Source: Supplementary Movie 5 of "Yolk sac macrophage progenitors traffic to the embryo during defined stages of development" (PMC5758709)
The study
The authors use intravital microscopy and genetic fate mapping in mouse embryos to examine whether, how and when macrophages and their progenitors move from the yolk sac to the embryo.

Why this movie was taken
It belongs to a set filming the yolk sac of Cx3cr1-GFP/+ knock-in embryos at different ages (E10.5, E12.5, E16.5); this one is E16.5. GFP (green) marks cells expressing the fractalkine receptor CX3CR1, here macrophages and pre-macrophages. The yolk sac is also autofluorescent, and vessel borders are recognised by natural contrast in the GFP channel; no separate vessel dye is stated for this movie. Single panel, live epifluorescence imaging in warmed buffer at 37 °C. The printed clock runs from 0 to 98 s. Scale bar 100 µm. The genotype is taken from the paper's text; the movie's own description gives only CX3CR1+ cells, yolk sac and age.

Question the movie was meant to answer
At this age, where are the GFP-positive cells, what do they look like, and do any of them move, in the tissue or inside the vessels?

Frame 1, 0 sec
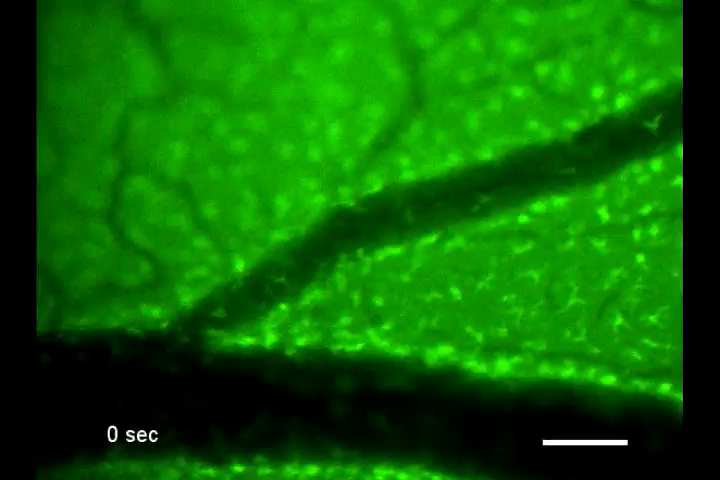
The E16.5 yolk sac is a thin membrane in which absorptive visceral endoderm overlies mesoderm carrying the vitelline vessels: arteries bring blood from the embryo and veins return it (PMC11137303). Its macrophages arise from yolk sac progenitors. Other work shows that CX3CR1-positive pre-macrophages can enter the blood and seed embryonic organs around mid-gestation, while those that stay differentiate into local phagocytes. The movie asks whether, at this late age, GFP-positive cells still travel or have settled.

A broad vessel and the branch joining it stand out as dark lumens, probably because haemoglobin in the packed red cells absorbs light, and finer vessels thread the tissue beyond the branch. In the wedge between the two large vessels, many GFP-positive cells extend short branched processes, the shape of differentiated tissue macrophages. Bright cells also crowd along the vessel borders. A few thin, branched cells lie across the branch itself; their spread processes suggest attachment on or in the wall rather than free passage in blood, though this projection cannot fix their depth. The rounder, hazier spots across the branch may be defocused macrophages or autofluorescent endoderm. No obvious rounded bright cell occupies a lumen, but one frame cannot reveal movement, and a fast-flowing cell could be smeared or missed.

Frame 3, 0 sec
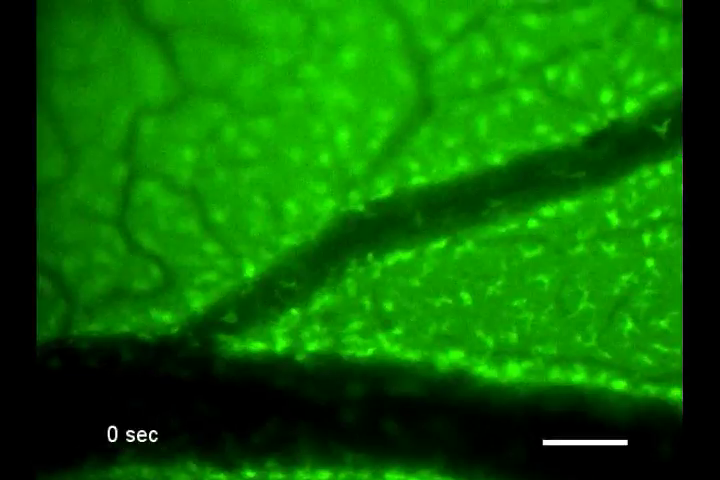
The GFP-positive cells hold their places in the tissue. The whole membrane slides by roughly 10 to 13 µm while the clock still reads 0 sec, and the vessels and macrophages travel together in the same direction. Macrophages crawling on their own would take different paths and typically cover only micrometres per minute, so this is passive movement of a thin, floating membrane, perhaps driven by the embryo, the pulse or the buffer.

The shift also works as a test of attachment. The thin, branched cells across the branch vessel, including the forked one far along it, keep their shapes and their distances from the vessel borders. This strengthens the view that they are anchored on or in the wall, since a cell carried by blood would have moved relative to the wall. Fine vessels beyond the branch are now clearer, more likely because the membrane moved closer to focus than because they filled with red cells. No rounded bright cell appears in either large lumen.

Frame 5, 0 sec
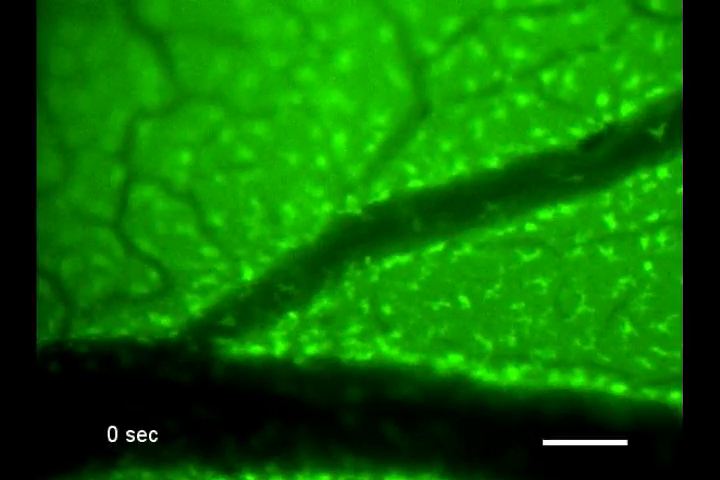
The macrophages again stay where they are in the tissue, while the membrane drifts passively as a sheet. Vessel borders, the branched cells of the wedge and the faint cells on the branch all shift together by about 5 µm within the same clock second, and the spacing between neighbouring cells barely changes. The cell bodies keep their outlines and no process visibly extends or retracts. That is expected, because under a second is too short to reveal crawling or probing, so it says little about slow motility.

A fine vessel curving through the wedge is a little clearer, with a branched macrophage close beside it, so these cells are not confined to the large vessels' borders. The thin cell near the confluence looks fainter but keeps its place, probably because it left focus as the membrane moved. No rounded GFP-positive cell is seen in either large lumen, although a brief or deep passage could be missed.

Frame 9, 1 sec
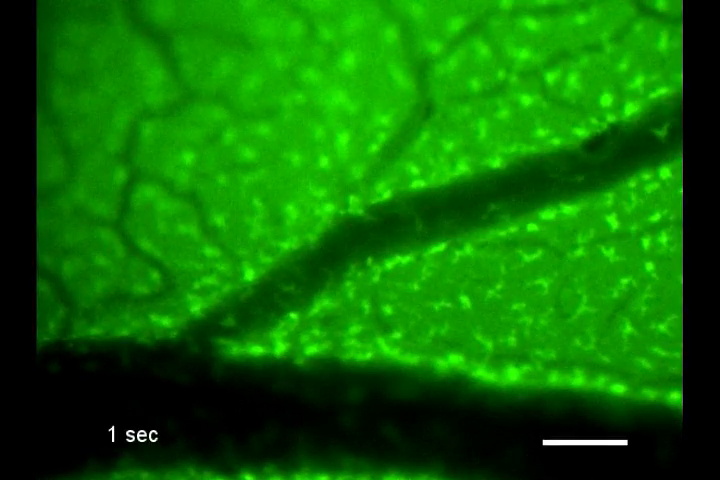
The GFP-positive cells remain settled, and the only displacement is still passive. The membrane now deforms slightly instead of sliding as one sheet: tissue along and beyond the branch vessel shifts by about 4 µm, while the cells lining the large vessel hardly move. The large vessel may act as a stiffer, better-tethered edge while the thin membrane beyond it flexes, perhaps with the pulse or buffer, though a slight tilt could look similar.

Macrophages move with the tissue around them. The forked cell on the branch keeps its shape and its distance from the vessel border, again favouring attachment to the wall. A small dark pocket on the branch's outer border also travels with the wall, so it is probably a fixed feature, such as the mouth of a joining vessel, rather than passing red cells. No rounded GFP-positive cell appears in either lumen, but one second remains too short to judge crawling or rule out rare circulating cells.

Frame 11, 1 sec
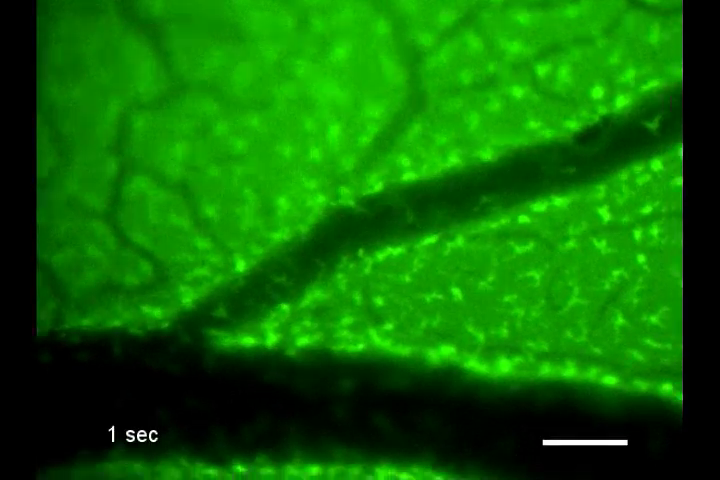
The GFP-positive cells keep their places in the tissue while the yolk sac membrane slides again, now by about 13 µm, and this slide brings the whole field back to within about 2 µm of where it lay at the start. The membrane is therefore swinging to and fro, roughly 1.6 seconds for a full cycle, rather than drifting away. Both large vessels, the branched macrophages in the wedge and the cells beyond the branch all move by nearly the same amount in the same direction, far too fast and too uniformly for crawling. The large vessel's border travels with the rest, which weakens my earlier suggestion that it is a better-tethered edge; embryo movement, maternal breathing or the pulse could drive such a repeated swing.

The thin cells lying across the branch, including the forked one, keep their shapes and positions relative to its borders, again as expected of cells anchored on or in the wall. The slide brings more of the large vessel's far bank into view, where closely spaced GFP-positive cells also line the border, so macrophages accumulate along both sides. No rounded bright cell is seen travelling in either lumen.

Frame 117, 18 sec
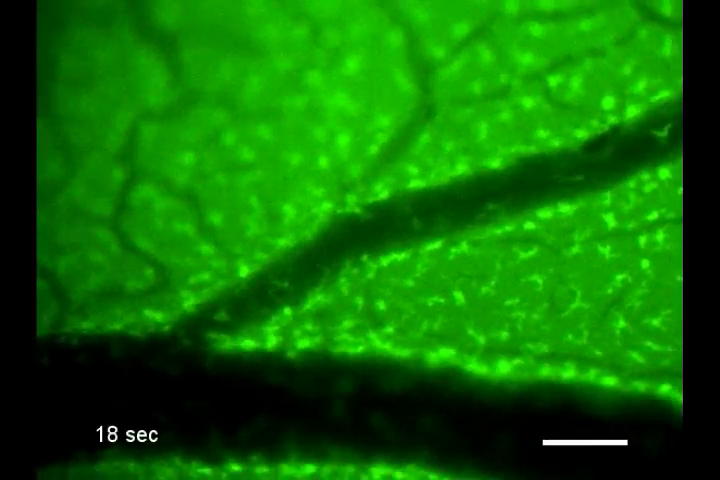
The macrophages stay settled through about 17 seconds of repeated rocking, and a brief change of focus shows that the tissue beyond the branch holds the same kind of cell as the wedge. From about 8 to 10 seconds the focal plane moves into that tissue while the wedge blurs. The hazy spots there sharpen into many GFP-positive cells with short branched processes, often beside fine vessels, so they are mostly defocused macrophages rather than autofluorescent endoderm. One cell just beyond the branch's outer border stays compact and rounded even in this sharp view, so its shape is real. A fine vessel there breaks into dark segments, probably red-cell columns, and bright cells at the gaps may lie over it. A fine vessel also runs up to the dark pocket on the branch, which fits a joining vessel's mouth.

The whole-field swings of about 14 µm die away after some 4 seconds. Afterwards the middle of the branch lies almost still while the wedge and the large vessel's border rock by about 6 to 9 µm, so it is now the branch that seems better held. The forked cell and the short, thin cells near the bend hold their positions relative to the wall, whereas cells free in flowing blood would have been swept away. No rounded GFP-positive cell is evident in either lumen, and slow crawling is not yet tested.

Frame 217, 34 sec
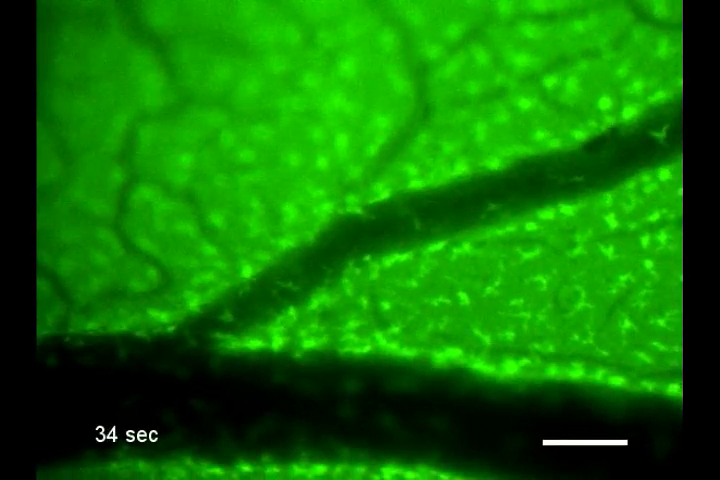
Blood is visibly flowing in at least one fine vessel, while the macrophages around it stay resident. At about 29 to 30 seconds a pale gap in the dark red-cell column travels along the fine vessel beyond the branch, round its bend and down toward the branch, covering some 150 µm in about 1.6 seconds, near 100 µm per second. Each stretch darkens again behind it, so this is transport along the vessel rather than focus, and this vessel probably drains into the branch. The gap never becomes brighter than the tissue beside it, so it is more likely plasma, or an unlabelled cell spacing the red cells, than a bright GFP-positive cell.

The wedge keeps its paired cells and the curved cell beside the fine vessel, the large vessel keeps its border of bright cells, and no branched cell has visibly rounded up, as a cell preparing to detach might. The membrane is slightly strained: tissue near the confluence and in the wedge has shifted several micrometres one way, and the far part of the branch a little the opposite way. Each cell across the branch follows its own stretch of wall, which strengthens the case for attachment. No rounded GFP-positive cell is seen travelling in either large lumen, though fast or deep passages could be missed.

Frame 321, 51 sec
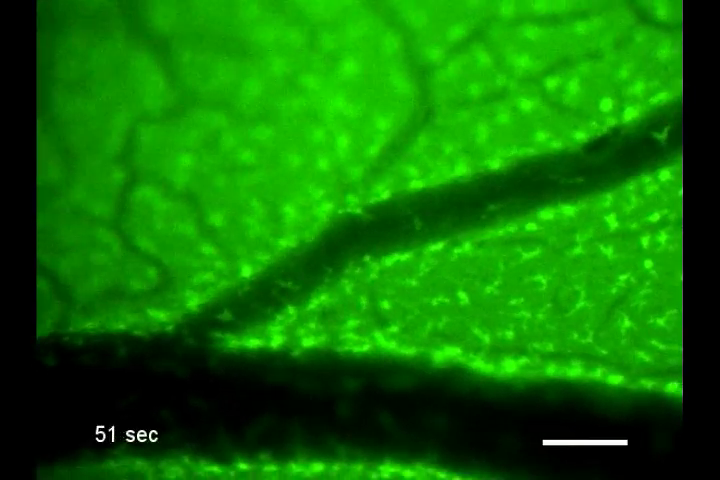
The macrophages have not visibly changed their arrangement after another 17 seconds of rocking, which fits a settled population. The paired cells in the wedge, the bright rows along both vessels and the forked cell on the branch all keep their neighbours. A small cell on the branch close to the confluence is easier to see, but it was already faintly present at the same site, so it has probably come into focus rather than arrived.

The large vessel adds one clue. Dim, hazy patches across its lumen stay in nearly the same places relative to its border, so they are not cells carried by blood. They are probably defocused macrophages or autofluorescent endoderm above or below the lumen.

No rounded GFP-positive cell is seen travelling in either vessel. Slow movement can now be judged against neighbouring cells, which removes the sway: since 18 seconds nearly all cells (about 95%) have stayed within 1.4 µm of their place among their neighbours, so net crawling of more than about 3 µm per minute is unlikely for most of them.

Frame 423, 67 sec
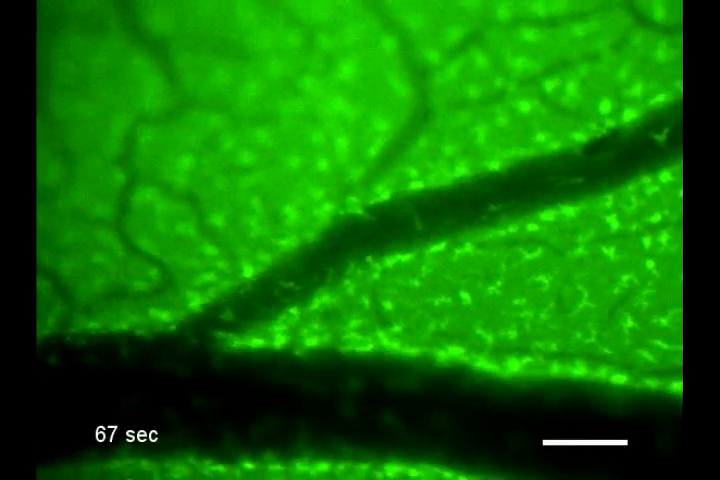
The macrophages keep the same arrangement after another 16 seconds, as expected of a settled population. The paired cells in the wedge, the bright rows along the vessels and the forked cell on the branch all hold their sites relative to nearby landmarks, with only small shifts that fit the membrane's sway.

Cell shape adds a point. A compact, rounded GFP-positive cell among the branched cells of the wedge, and another just beyond the branch's outer border, were already present at 51 seconds and have stayed beside the same neighbours. Rounded shape alone therefore does not mark a travelling cell here; they could be less branched macrophages, pre-macrophages or cells seen end-on.

The small cell near the confluence has dimmed in place, supporting a focus change over arrival or departure. A fine vessel in the wedge is slightly clearer, probably also from focus, though red-cell filling is possible. No GFP-positive cell is seen travelling in either lumen. Measured against their neighbours, nearly all cells have moved less than 1.5 µm in the 49 seconds since 18 seconds, so any crawling must be slower than about 2 µm per minute for most of them.

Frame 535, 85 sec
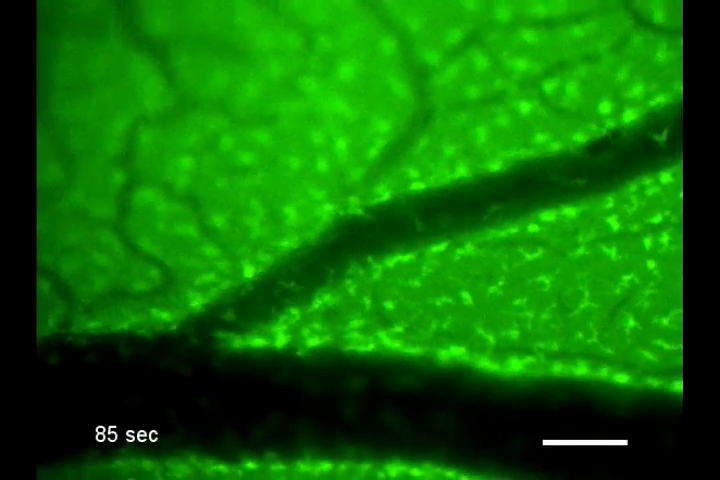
The macrophages stay settled through another 18 seconds. The membrane has swayed back almost to where it lay at 67 seconds, so cells can be compared nearly directly. The paired cells and their branched neighbours in the wedge, the rounded cell beyond the branch and the forked cell on it all return to within about 2 µm of their earlier sites, with no clear change in their processes. Once the remaining tissue motion is removed, about 95% of cells lie within 1.2 µm of where they were.

That matters for the cells across the branch. In adult microvessels, patrolling monocytes crawl along the endothelium at around 9 to 17 µm per minute (PMC5742122), which would have carried them some 3 to 5 µm in this interval. The cells across the branch are therefore probably not patrolling its wall but sitting in or around it. Very slow migration, or a pause in crawling, remains possible.

The faint elongated cell farther along the branch has dimmed in place, most likely through focus. No GFP-positive cell is seen travelling in either lumen.

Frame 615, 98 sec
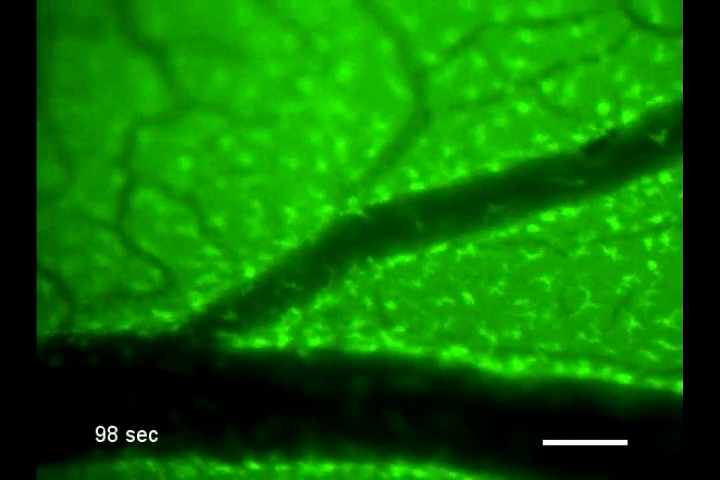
The macrophages end the movie as they began it, resident in the tissue with no GFP-positive cell visibly travelling. Over these 13 seconds, the paired cells, their branched neighbours and the bright rows along both vessels keep their arrangement. The wedge and the far part of the branch have each shifted by only about 2 µm, in opposite directions along the membrane, which fits its small strain.

The rocking takes about 1.7 seconds per cycle early on and 1.8 seconds now, or some 33 per minute. Fetal mouse hearts beat at roughly 150 to 220 per minute from E14.5 to E17.5 (PMC3951091), while the mother's breathing is known to shake such preparations (PMC7858264), so breathing of the anaesthetised mother is the likelier driver, if the embryo was still connected to her. Within one cycle, a thin cell on the branch near the wedge fades and sharpens in place, supporting focus rather than cell arrival as the cause of such changes.

From 18 seconds to the end, about 95% of the cells have moved less than 1.7 µm relative to their neighbours and none by more than about 4 µm. At E16.5 this field therefore favours settled, mostly branched macrophages concentrated along vessels. Crawling slower than about 3 µm per minute and rare, fast or deep circulating cells cannot be excluded in 98 seconds.

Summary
In the E16.5 yolk sac, GFP-positive macrophages behave as a resident population along the vitelline vessels. Dark lumens, probably filled with light-absorbing red cells, mark a large vessel and its branch. Branched macrophages occupy the wedge between them, bright cells crowd the vessel borders, and a few thin, branched cells lie across the branch. At 8 to 10 seconds the focus moves briefly into the tissue beyond the branch and shows that its hazy spots are mostly branched macrophages too.

For the first 4 seconds the whole membrane swings by about 14 µm, carrying vessels and macrophages together. Afterwards the middle of the branch is nearly still while tissue on either side rocks every 1.7 to 1.8 seconds to the end. Maternal breathing is the likelier driver, since such preparations pick it up (PMC7858264), but that is a guess. The two sides also creep slowly in different directions, and cells follow their local tissue.

From 18 seconds to the end the same cells keep their neighbours, and several fade and sharpen in place through focus. At about 29 to 30 seconds a pale gap in the red-cell column runs along a fine vessel toward the branch at roughly 100 µm per second, so blood is moving there. No macrophage visibly rounds up, detaches or enters a lumen. Other work places yolk sac export of pre-macrophages around mid-gestation; this later stillness fits its decline but cannot date it.

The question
The movie answers much of it. GFP-positive cells lie throughout the tissue on both sides of the branch, concentrate along both large vessels, and are mostly branched where focus is good, with a few rounded. No migration is seen in the tissue: over 78 seconds about 95% of the cells moved less than 1.7 µm relative to their neighbours and none more than about 4 µm, which leaves little room for net crawling above roughly 3 µm per minute. Slower crawling is untested. No GFP-positive cell is seen travelling in either large lumen or in the fine vessel with visible flow, and the forked cell on the branch stays put from 0 to 98 seconds. In the E10.5 movie of the same set, bright cells carried along the vessel are plain at a similar scale, so frequent traffic of that brightness in the branch would have shown here. The large vessel is too dark for a strong test, flow within the two large lumens could not be confirmed, and fast, deep or rare cells could be missed, so absence of circulating cells is not proved.

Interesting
First, GFP-positive cells concentrate along both banks of the large vessel and at the confluence. They might respond to endothelial or mural signals, or support the vessel. The pattern is clear in this field, though the curving vessel edge may stack cells in projection, and its cause is unknown. Counting cells against distance from stained endothelium in three dimensions, then depleting macrophages, would test it.

Second, thin, branched cells lie across the branch and move with its wall. They could be perivascular macrophages wrapping it, cells attached inside, or wall cells reaching into the blood, as the study's E10.5 movie shows for mature macrophages. Attachment is likely, the side of the wall unknown. Confocal stacks with a vessel dye and an endothelial label would decide, with an intravenous antibody showing which cells face the blood.

Third, rounded cells sit stably among branched ones, in the wedge and beyond the branch. The one beyond the branch stays compact at 8 to 10 seconds, when its neighbours sharpen into branched shapes, so blur alone does not explain it. They could be pre-macrophages, dividing cells or macrophages seen end-on. Hours of imaging, stabilised against the rocking, followed by staining for maturation and proliferation markers, would separate these.

